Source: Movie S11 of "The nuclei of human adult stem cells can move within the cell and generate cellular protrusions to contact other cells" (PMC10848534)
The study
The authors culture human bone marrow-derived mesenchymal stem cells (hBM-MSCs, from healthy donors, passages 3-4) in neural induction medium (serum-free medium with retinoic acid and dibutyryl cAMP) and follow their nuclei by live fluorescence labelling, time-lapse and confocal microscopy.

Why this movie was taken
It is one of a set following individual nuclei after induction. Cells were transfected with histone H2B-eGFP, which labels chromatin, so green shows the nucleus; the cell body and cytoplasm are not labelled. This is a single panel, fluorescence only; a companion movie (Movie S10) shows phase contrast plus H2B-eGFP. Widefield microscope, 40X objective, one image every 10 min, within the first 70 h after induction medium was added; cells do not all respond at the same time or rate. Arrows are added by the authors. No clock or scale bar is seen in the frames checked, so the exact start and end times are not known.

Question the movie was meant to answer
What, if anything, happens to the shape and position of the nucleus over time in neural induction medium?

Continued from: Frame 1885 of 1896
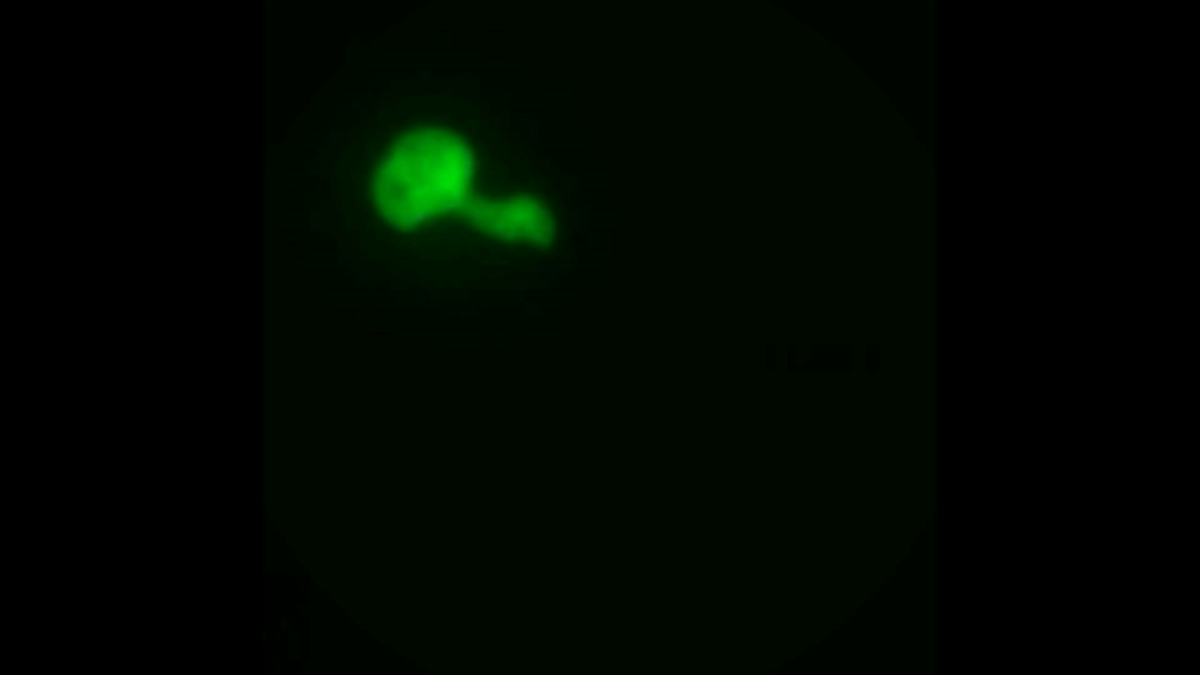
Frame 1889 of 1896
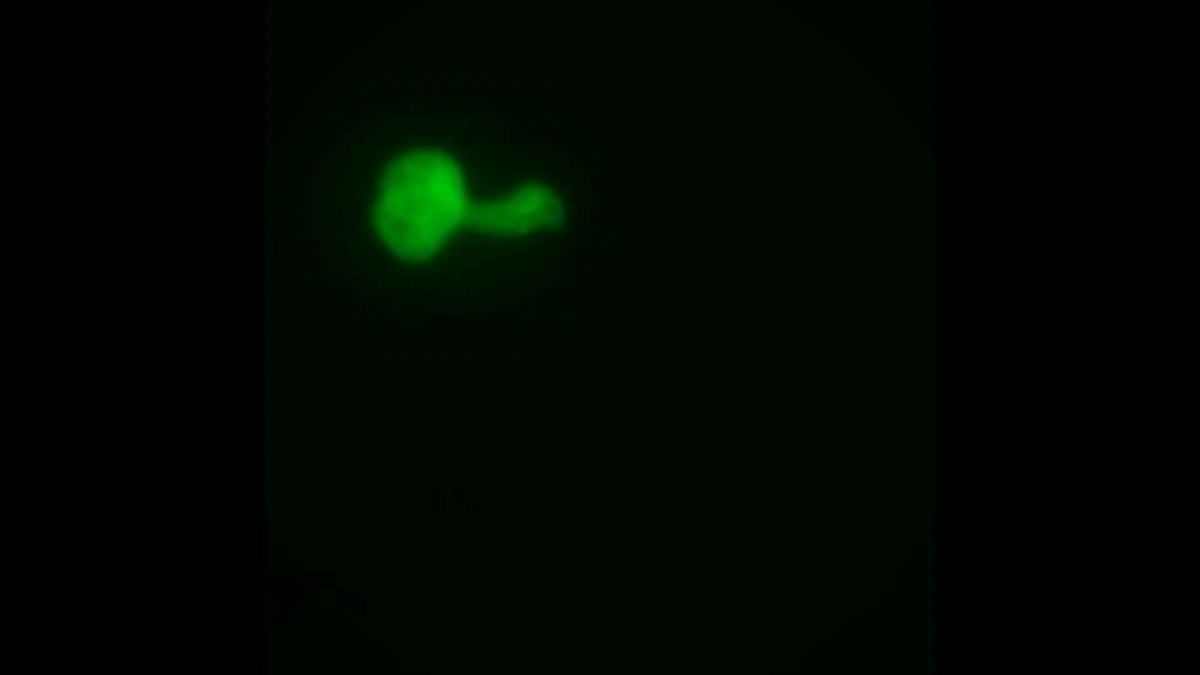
The two-lobed nucleus makes one more swing, smaller than the last, in a single 10-min step that is the movie's last new image; whether it then pauses cannot be told. The line between the lobes turns by about 20°. The large lobe shifts by roughly a fifth of its diameter while the small lobe's centre shifts less, the other way, which again fits a pivot near the small lobe. A dark, nucleolus-like gap in the large lobe turns by a similar angle, so the nucleus rotates largely as a unit, probably under cytoskeletal torque.

The neck now joins nearer the middle of the large lobe's side, the hollow beside it flattens, and the H2B patch at its base dims. A slight roll would explain all three, without lasting chromatin condensation. The small lobe also straightens along the neck, consistent with a pliant bridge. A shallow dent remains opposite the neck, so the earlier cleft had not wholly relaxed. Chromatin stays mottled and continuous between the lobes, without separation.

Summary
The nucleus is held in shape by a balance between its lamina and chromatin and the surrounding cytoskeleton. Here only chromatin (H2B-eGFP) is visible. Each image is held for about 7.5 frames, so the 1896 frames contain about 250 images; at the stated 10 min each this is about 42 h, counted from the first image rather than from induction.

The nucleus starts as a broad, flat interphase oval (frame 1), then shifts and rotates while a dim strip and ridge form on one side (237-429). In its first remodelling, mostly over about two hours, it folds into a crescent of about a third of the projected area (589). It becomes kidney-shaped (829), rocks (969), then partly reopens. In a second remodelling, about 26 h in, it is pinched and one half is drawn out into a tail (1173-1205). One compact, bright image (1209) is probably this nucleus seen end-on. From 1225 to the end, about 15 h, a large lobe and a small tail-like lobe stay joined by a narrow neck while the nucleus swings, reverses and probably rolls.

The companion phase-contrast movie of the same cell (Movie S10) shows the cell rounding up during the first fold. Loss of the tension that flattens the nucleus therefore probably explains the fold, followed by local squeezing and cytoskeletal torque. Mottled chromatin and reversible brightening argue against mitosis or apoptosis.

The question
For this one nucleus, the movie clearly shows that both shape and position change. The nucleus goes from oval (1) to crescent or kidney (589, 829) to two connected lobes (1225 onward; 1353, 1465, 1889). It also moves across the field and rotates repeatedly, with reversals (1365, 1433, 1457). Chromatin stays joined, so the nucleus becomes lobed without visibly dividing.

This movie alone cannot separate nuclear movement from cell movement, because cytoplasm is unlabelled. The companion movie helps: marginal fibres and blebs keep their places during large swings while the cell surface bulges over the large lobe, so the nucleus probably moves within the cell and reshapes it. The movie also does not show that induction medium is the cause. In the paper's uninduced control (Movie S1), the marked labelled nucleus moves and turns but stays a smooth oval over about 20 h, so folding and lobing, not rotation itself, distinguish the induced cell; that too is one nucleus, followed for less time. Some apparent shape change reflects tilt and focus.

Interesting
1. The nucleus can turn by 60-85° in 10 min and then reverse (1365-1637). Opposing microtubule motors could cause this, as nesprin-2 recruits both kinesin-1 and dynein in neurons (PMC11310688). I am sure of the reversals but unsure of the cause. Label membrane and microtubules, image faster, then inhibit dynein or disrupt LINC complexes.

2. The chromatin neck persists from 1225 to 1889, bending and changing width without visible breakage, although the small lobe lies in broad cytoplasm rather than a narrow process. This suggests a pliant envelope, perhaps low in lamin A/C, with an internal constriction. I am fairly sure of continuous chromatin and unsure of the envelope or lamin. Image lamins and actin in 3D, check for rupture with an NLS reporter and for DNA damage with 53BP1, and vary lamin A/C.

3. The dim strip and ridge appear (237-429) before the fold at 589, on the side that becomes concave and that faces granular cytoplasm in the companion movie. An early groove might predict where the nucleus folds as the cell rounds; in endothelial cells, rounding a flat nucleus wrinkles its lamina at constant volume and area (PMC12910434). I am moderately sure of the link, but this is one nucleus. Track many nuclei by confocal microscopy with actin and centrosome markers, with and without induction.

